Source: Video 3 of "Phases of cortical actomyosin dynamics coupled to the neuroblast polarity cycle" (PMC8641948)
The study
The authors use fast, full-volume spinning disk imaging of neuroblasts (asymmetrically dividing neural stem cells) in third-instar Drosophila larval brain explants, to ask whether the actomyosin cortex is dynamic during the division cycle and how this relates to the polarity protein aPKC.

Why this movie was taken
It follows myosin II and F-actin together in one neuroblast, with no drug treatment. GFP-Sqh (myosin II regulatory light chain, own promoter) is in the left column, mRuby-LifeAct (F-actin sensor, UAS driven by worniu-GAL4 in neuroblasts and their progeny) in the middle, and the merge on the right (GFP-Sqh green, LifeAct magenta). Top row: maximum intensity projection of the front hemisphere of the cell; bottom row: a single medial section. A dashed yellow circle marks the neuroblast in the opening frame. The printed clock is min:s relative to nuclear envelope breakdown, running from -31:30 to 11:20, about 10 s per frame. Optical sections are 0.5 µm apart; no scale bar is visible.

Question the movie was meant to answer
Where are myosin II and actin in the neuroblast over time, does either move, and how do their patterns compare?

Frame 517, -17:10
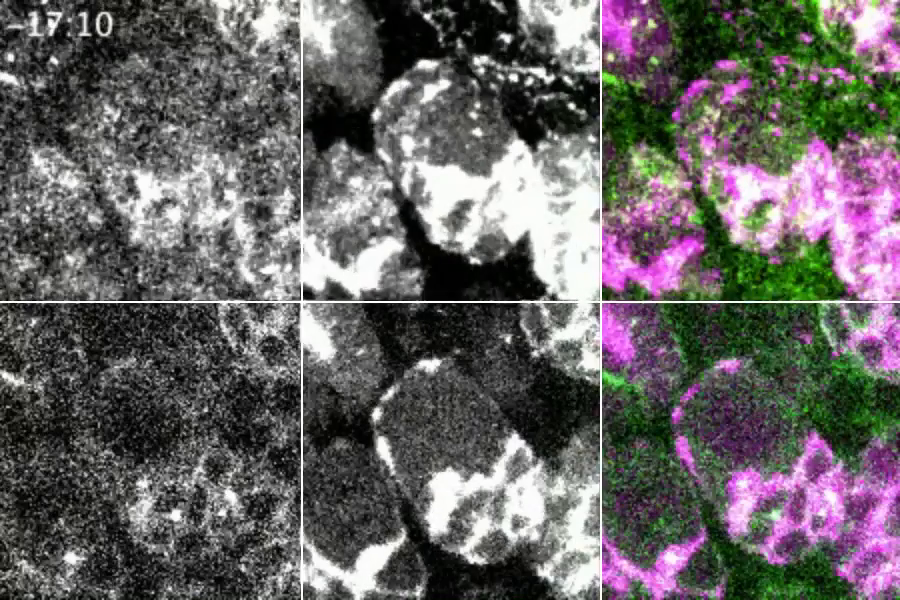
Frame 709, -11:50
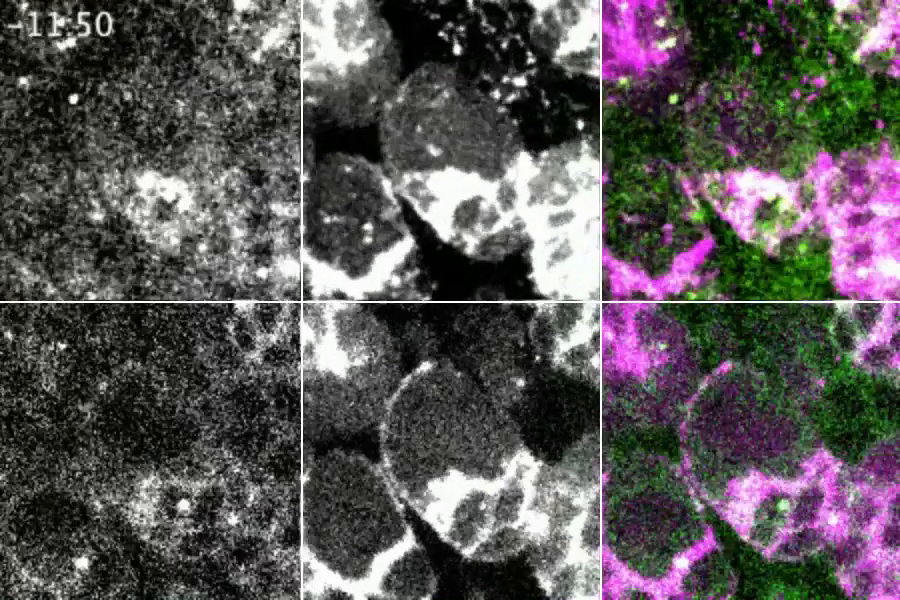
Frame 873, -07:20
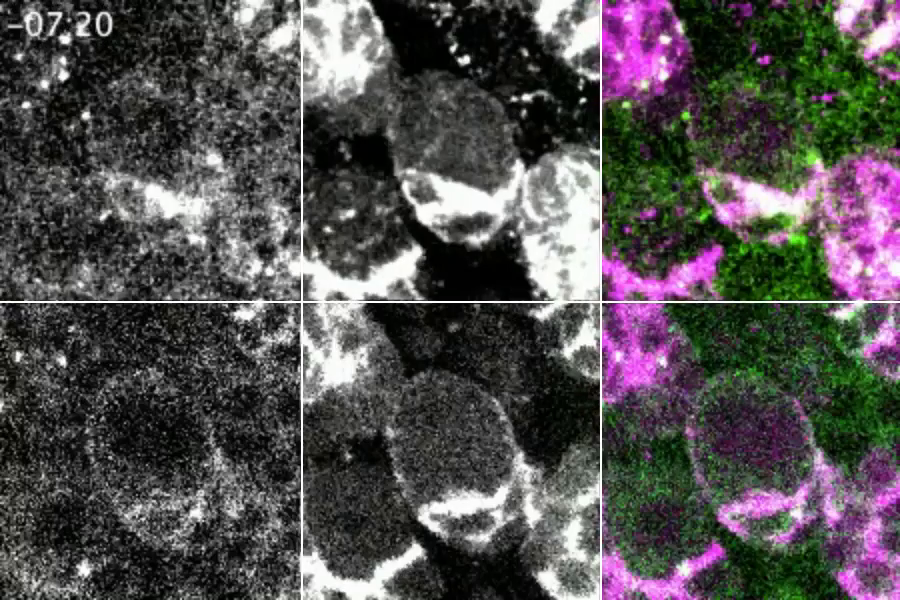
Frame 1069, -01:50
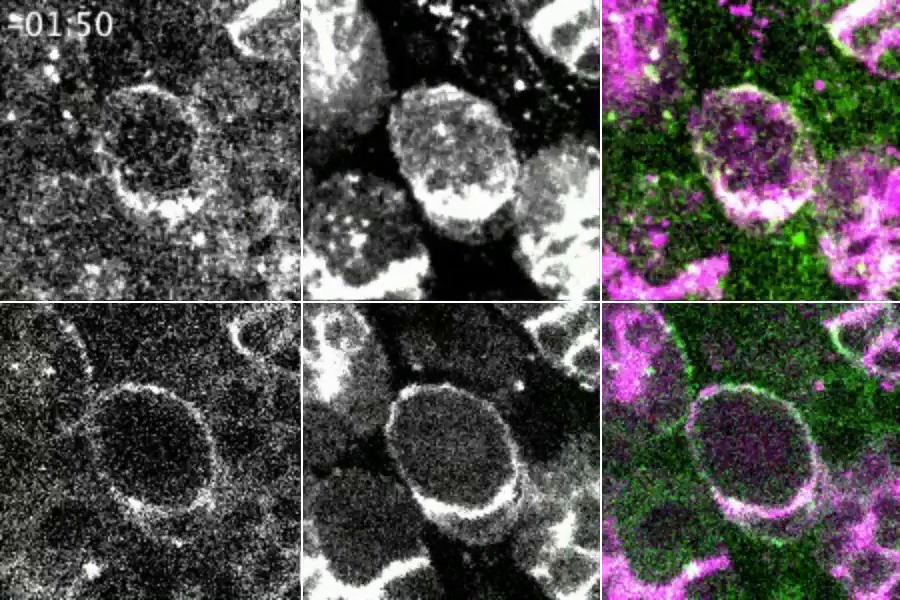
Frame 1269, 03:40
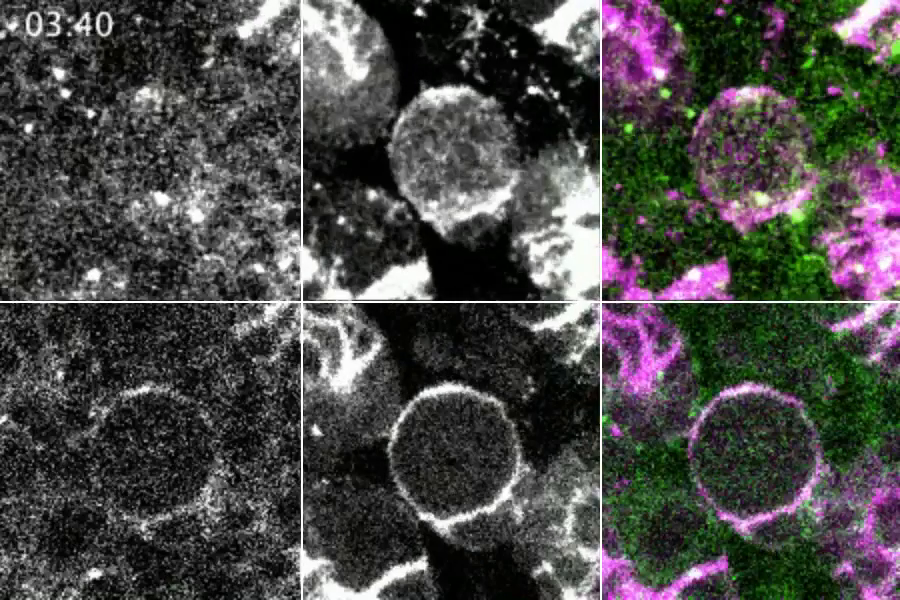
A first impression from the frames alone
Clock-like actomyosin waves strengthen cycle by cycle before nuclear envelope breakdown and cross the cell in one preferred direction. Seen: from about -12:00, LifeAct and GFP-Sqh sweep the front surface about every 64 s. The surface is almost bare between pulses (-07:20) and covered or half covered during them (-05:50, -04:40, -03:30). Most pulses start on the flank near the large progeny mass and finish on the far apical flank, mainly across the polarity axis. Established: excitable Rho-actin circuits make comparable waves in frog and starfish cells. Inference: rising pre-mitotic kinase activity may lower the threshold of such a circuit. A repeated direction also needs a fixed pacemaker or a gradient of excitability. The background mentions no rhythm or direction.

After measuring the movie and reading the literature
Minute-by-minute actomyosin waves before neural stem cell division
Before this fly neural stem cell divides, waves of actin and myosin cross its surface about once a minute, and 7 of the last 8 go roughly the same way; the authors already describe and plot the waves, and their growing strength was not seen in every cell.

What this cannot show comes first: one front hemisphere per cell, no Rho sensor and no kinase inhibition, so neither the circuit, nor a pacemaker, nor a mitotic trigger was tested.

The observation itself is real. In the last minutes before nuclear envelope breakdown (NEB), a pulse of actin, followed within about 10 s by myosin II, crosses the labelled neuroblast every 60-70 s, leaving the surface nearly bare in between. The cell is not rolling or changing focus: medial shifts are a pixel at most, the medial interior is flat, and static patches stay put as waves pass. A neighbouring neuroblast pulses too, in another direction, which argues against a scanning artefact. Roughly one-minute pulses appear in 4 of 4 undrugged cells tested.

Strength needs correcting. Pulses are about six times larger in the last 8 min than before -15 min, but they step up at about -8 min and then plateau. Of three dividing cells, two strengthen; Video 1 does not, and both other videos fade in the last few minutes before NEB. The neighbour pulsed strongly, faded, and had not divided when the movie ended. Strength is therefore not a countdown to mitosis, and the kinase idea is weakened, though not excluded.

Direction holds in part. Seven of the last eight waves lie within 50 degrees of a shared heading across the polarity axis; earlier ones do not. The neighbour repeats its heading in 12 of 14 waves, but toward its own progeny, so progeny contact does not set the starting side. Video 1 only leans one way and Video 2 does not repeat. That is two clear cells of four, both in one field. A wave circling the cell would explain repetition as well as a pacemaker.

The source paper already covers the core: waves crossing the whole cell, mostly along the equator, "more regular near mitosis, with a new pulse appearing immediately following the completion of the prior one", with myosin II in the same phases. Figure 4A shows one of these pulses, and Figure 4B is an equatorial kymograph of this movie in which the bands, their strengthening and their tilt can be seen. Unstated in the text I read are the period, the amplitude history and within-cell persistence of direction.

Rho-driven waves of this kind are known in frog and starfish and are associated with nuclear release of Rho regulators in fly nurse cells. The neuroblast pulses begin long before NEB, so breakdown itself cannot start them.

What remains is a small lead, persistence of wave direction in some cells, needing full-sphere data from many cells.

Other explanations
1. Cell rolling or depth change: 3%. Against: medial shifts of at most 1 px, flat medial interior, static patches crossed by waves, two cells with different directions.
2. Z-stack acquisition skew: 2%. Against: crossing takes several 10 s frames; directions differ between cells.
3. Wave circling the cell, seen only in front, as cause of the repeated direction: about 35%. Untested: no back hemisphere, and the medial rim was not unwrapped.
4. Fixed pacemaker or excitability gradient (first reader): about 30%. For: 7 of the last 8 pulses share a heading. Against: earlier pulses in the same cell do not, and the neighbour travels toward its progeny.
5. Rising Cdk1 lowering the threshold: about 20%. For: 2 of 3 dividing cells strengthen. Against: Video 1, the undivided neighbour, and the plateau or fading in the last minutes.
6. Display scaling or bleaching producing the rise: 3%. Bleaching would lower amplitude; saturation is small.

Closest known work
Nearest: PMC8641948 (source, opened): same cell, same waves, kymograph, "more regular near mitosis", equatorial. Left as new: a period and amplitude history, and persistence of direction in 2 of 4 cells.
PMC9206115 (opened, passages): Rho/F-actin/Ect2/RGA-3/4 waves in frog and starfish; regulator dose sets period, amplitude and regularity. Same kind of wave; different cells, mostly overexpression.
PMC10659369 (opened, passages): nuclear release of Ect2 and RhoGAP15B associated with myosin waves in fly nurse cells; notes Ect2 release shortly before NEB in mitosis. Possible mechanism, but neuroblast pulses start 20 min or more before NEB.
PMC8174105 (opened, word search): neuroblast membrane polarity; no match on periodic pulses.
PMC10331462 (opened, word search): no match for pulses or waves.
PMC13281794 (not opened, abstract opening only): periodic cortical waves before spindle assembly in mitotic mast cells.
PMC4359025 (not opened): Pbl/Ect2 leaving the nucleus builds the mitotic cortex.

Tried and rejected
Fig 2-video 1 as a 13-cell amplitude test: one-minute sampling nearly equals the wave period. The same statistic on the main movie subsampled to one minute gave 13.5 to 31 for -10 to -2 min depending on starting frame, so it misses the known case and carries no weight; for the record, of the 8 cells with both windows, 4 rose and 4 fell from -20/-10 to -10/-2 min (L2N1, L2N3, L5N2, L5N4 up, L2N2, L2N4, L4N3, L5N1 down; L4N2 also up on partial coverage). A first whole-movie load failed for memory. Strengthening cycle by cycle: rejected within the last 8 pulses. Starting near progeny as a rule: rejected by the neighbour. Low-R2 plane fits are uninformative about direction, not evidence that it is random. Not done: medial rim unwrapping; measuring the CytoD cortex; any test of cause.

